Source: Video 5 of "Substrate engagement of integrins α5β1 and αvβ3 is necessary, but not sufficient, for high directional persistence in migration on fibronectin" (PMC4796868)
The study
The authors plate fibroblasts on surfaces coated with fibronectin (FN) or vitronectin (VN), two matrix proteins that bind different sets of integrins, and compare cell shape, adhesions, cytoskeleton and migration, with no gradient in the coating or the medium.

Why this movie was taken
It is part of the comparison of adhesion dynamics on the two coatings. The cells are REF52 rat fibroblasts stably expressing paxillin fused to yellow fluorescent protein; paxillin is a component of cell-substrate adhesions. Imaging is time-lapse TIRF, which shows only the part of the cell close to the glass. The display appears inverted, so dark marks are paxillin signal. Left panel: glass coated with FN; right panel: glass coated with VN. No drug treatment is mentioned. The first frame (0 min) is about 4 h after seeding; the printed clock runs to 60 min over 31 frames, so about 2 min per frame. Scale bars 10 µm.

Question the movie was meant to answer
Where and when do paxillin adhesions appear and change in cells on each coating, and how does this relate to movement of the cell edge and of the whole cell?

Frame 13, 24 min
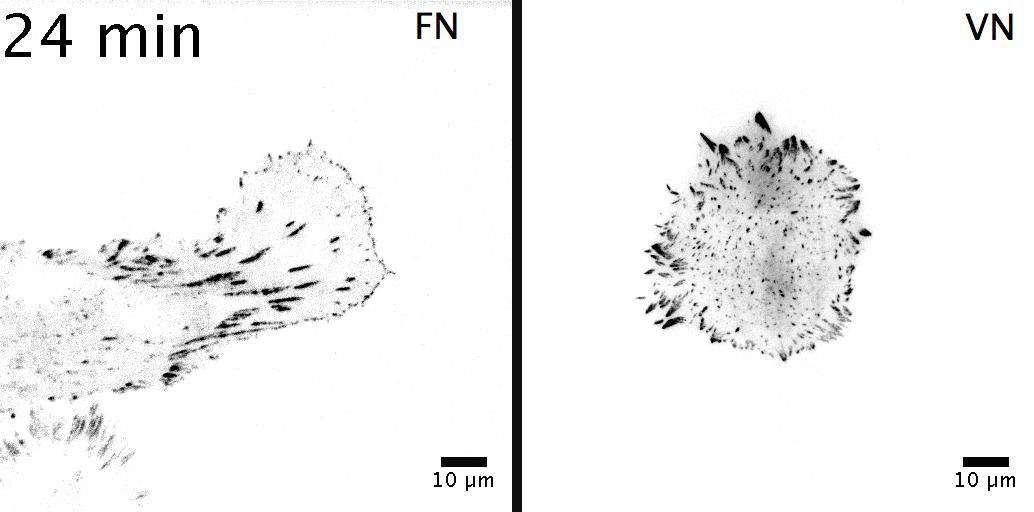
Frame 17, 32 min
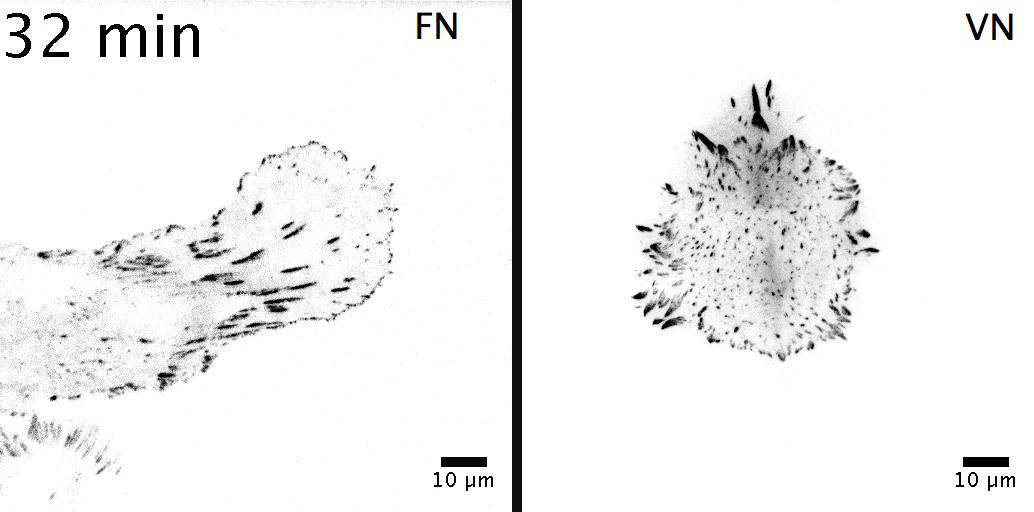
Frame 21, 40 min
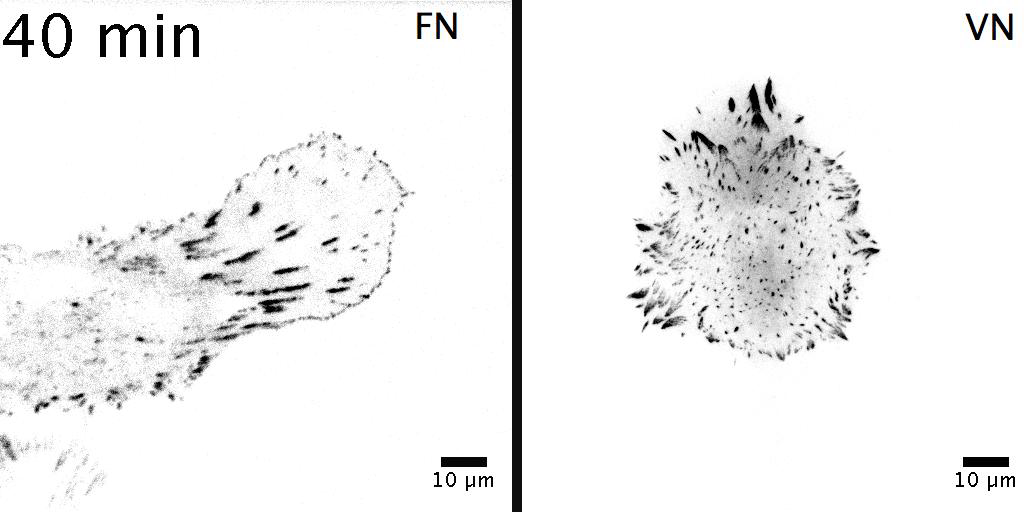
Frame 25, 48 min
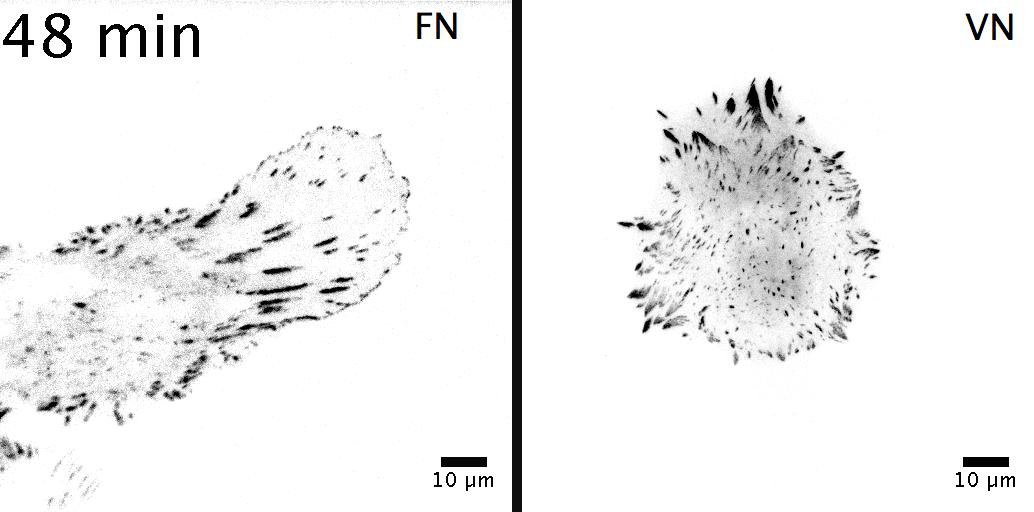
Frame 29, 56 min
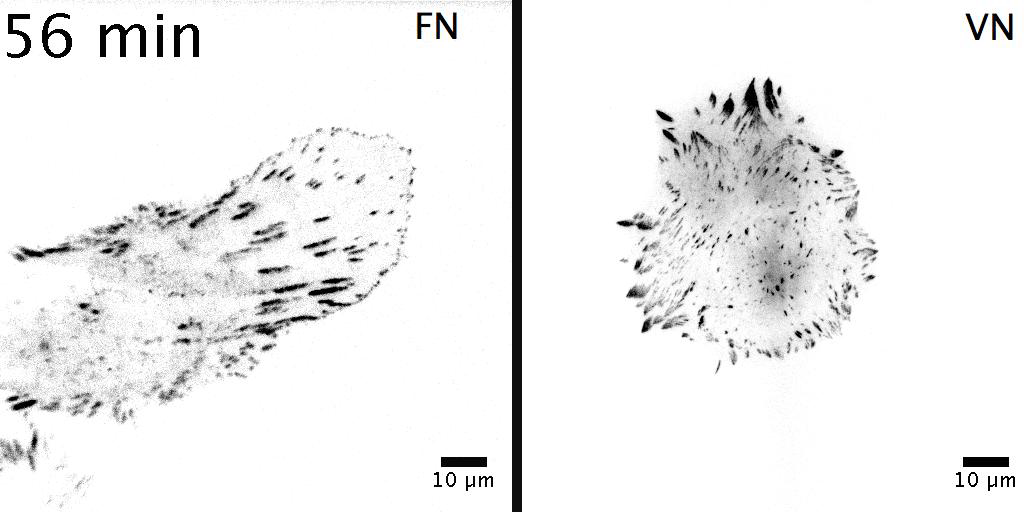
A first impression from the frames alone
New VN adhesions land almost in line with the outer tip of an existing adhesion, like a relay. Seen: at the apex a streak lands beyond the upper margin at frame 10 and grows into a wedge. At frame 14 a second streak appears almost end-to-end with that wedge's outer tip. On the left flank a thin streak lands outside an established wedge along the same radial line at frame 22, and two streaks are added one beyond the other below the lower margin (about frames 21 and 28). Known: adhesions can form along filopodia, and filopodial bundles can be incorporated into lamellar actin bundles. Inference: an established adhesion, or the actin bundle anchored in it, may seed or guide the next spike, so spreading follows stored radial tracks rather than sites chosen at random. The notes describe touch-down sites but not this alignment.

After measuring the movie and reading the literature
New adhesions do not reliably follow old ones
In one fibroblast on vitronectin a few new adhesions land just beyond the tip of an older one, but only 8 of 30 new outlying adhesions lay on an older adhesion's line, which is what random placement along the cell margin gives.

A fibroblast on vitronectin sets down thin paxillin streaks up to about three micrometres beyond its margin, and some thicken into wedges. The first reader noticed streaks just beyond the tip of an older wedge and proposed that old adhesions, or their actin bundles, guide the next ones. Whether they do cannot be tested here: the movie has no actin or filopodium marker and nothing was ablated. What can be tested is whether the line-up beats chance. It does not.

The streaks are real: all 39 detected births are seen again in later frames and drift is at most about 0.3 pixel. Of the four quoted line-ups, one is clean (left flank, frame 22: 0.15 µm to the side, 10° off axis). Two start near an older tip but kink by 25-29° (frames 14 and 21-22). One is 3.8 µm to the side and is not in line (frame 28).

The margin is crowded, with about 41 adhesion pieces near it per frame, so picked examples need a comparison. I slid each of 30 outlying births along the margin, keeping its distance and its angle to the margin. Eight of 30 lay within 0.9 µm of an older axis; chance gives 8.2 to 9.4. Backward line and bearing were also at chance; the gap to the nearest adhesion was slightly above it (7 against 4.7 to 5.5) but not significantly. Straight artificial relays scored 100% on the first measure. For kinked relays the test is weaker, since the measures that would catch them find only about half of even straight planted ones.

Some results point either way. At a lower threshold bearings fell below chance (5 of 36 against 8.1 to 10.4), as in Video 3 (5 of 36 against 8.1 to 8.7). In Video 4 far births rose above it (9 of 46 against 4.9), while lateral offset there was below (3 of 54 against about 7). Both movies had poor outlines, and I draw nothing firm from them.

The best account for this one cell is chance alignment among radially pointing adhesions. That the streaks form along filopodia is an inference; it fits REF52 work in PMC4167701. An occasional relay remains possible and has a precedent: with myosin X expressed, filopodia start a second extension, in a new direction, from an adhesion at the first tip (PMC5651867).

The source paper says new adhesions on vitronectin form randomly around the periphery and marks them in Figure 4F. The count supports that wording for straight line-up, in one cell, with 30 events at 2 min steps.

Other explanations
1. Occasional true relay, a filopodium re-extending from an adhesion at its tip, often with a kink (about 20%). For: 1 of 4 quoted events clean, 2 of 4 tip-near and kinked; PMC5651867 describes this with a change of direction; gap measure 7 of 30 against 4.7-5.5; Video 4 far-birth bearing 9 of 46 against 4.9. Against: none of these stands out after the number of tests made; streaks also land with nothing behind them for 6 µm or more (frames 10, 17, 18, 19, 24).
2. General rule that older adhesions set straight radial tracks (about 3%). Against: 8 of 30 lateral, at chance, with a planted control at 1.00.
3. New adhesions avoid the line of older ones (about 2%). For: bearing below chance at the lower threshold (5 of 36 against 8.1-10.4) and in Video 3 (5 of 36 against 8.1-8.7). Against: not seen in lateral offset at that threshold (12 against 11.0-12.6), and Video 4 leans the other way; small faint spots have poor orientation fits.
4. Imaging artefact (drift, splice): rejected.

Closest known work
PMC5651867 (opened by passages), the nearest: with myosin X expressed, filopodia extend a second time from a nascent adhesion at the first tip, with widely spread changes of direction (n = 85) and vinculin and integrin at the bend. Same: an adhesion as launch point. Differs: overexpressed myosin X with actin and tip markers; not paxillin wedges on VN. Left as new here: only a negative count, 8 of 30 against 8.2-9.4 expected, for straight line-up in one VN cell.
PMC4167701 (opened by passages): REF52 beta3-integrin cells on FN; adhesions form at filopodium tips and bases, lengthen, widen as the lamellipodium arrives, and keep the radial actin bundle; filopodial contact sites often direct later adhesions. Same: streak growing into a wedge, same cell line. Differs: FN; no alignment test in the passages read.
PMC2910478 (passages read): nothing on in-line adhesions there.
PMC4589889, PMC3396643: seen only in search results, not opened.

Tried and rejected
Four alignment measures, two kinds of random placement, a far-birth subset and one lower threshold gave no consistent excess. Isolated departures in either direction were not taken as findings: bearing below chance at the lower threshold and in Video 3, bearing above chance in Video 4 far births. A higher-threshold setting was not run; two runs returned nothing. A first try at single-event geometry merged the apex streak with the cell and was redone. Relay from earlier outposts only, and a planted control with kinked relays, were not tested.

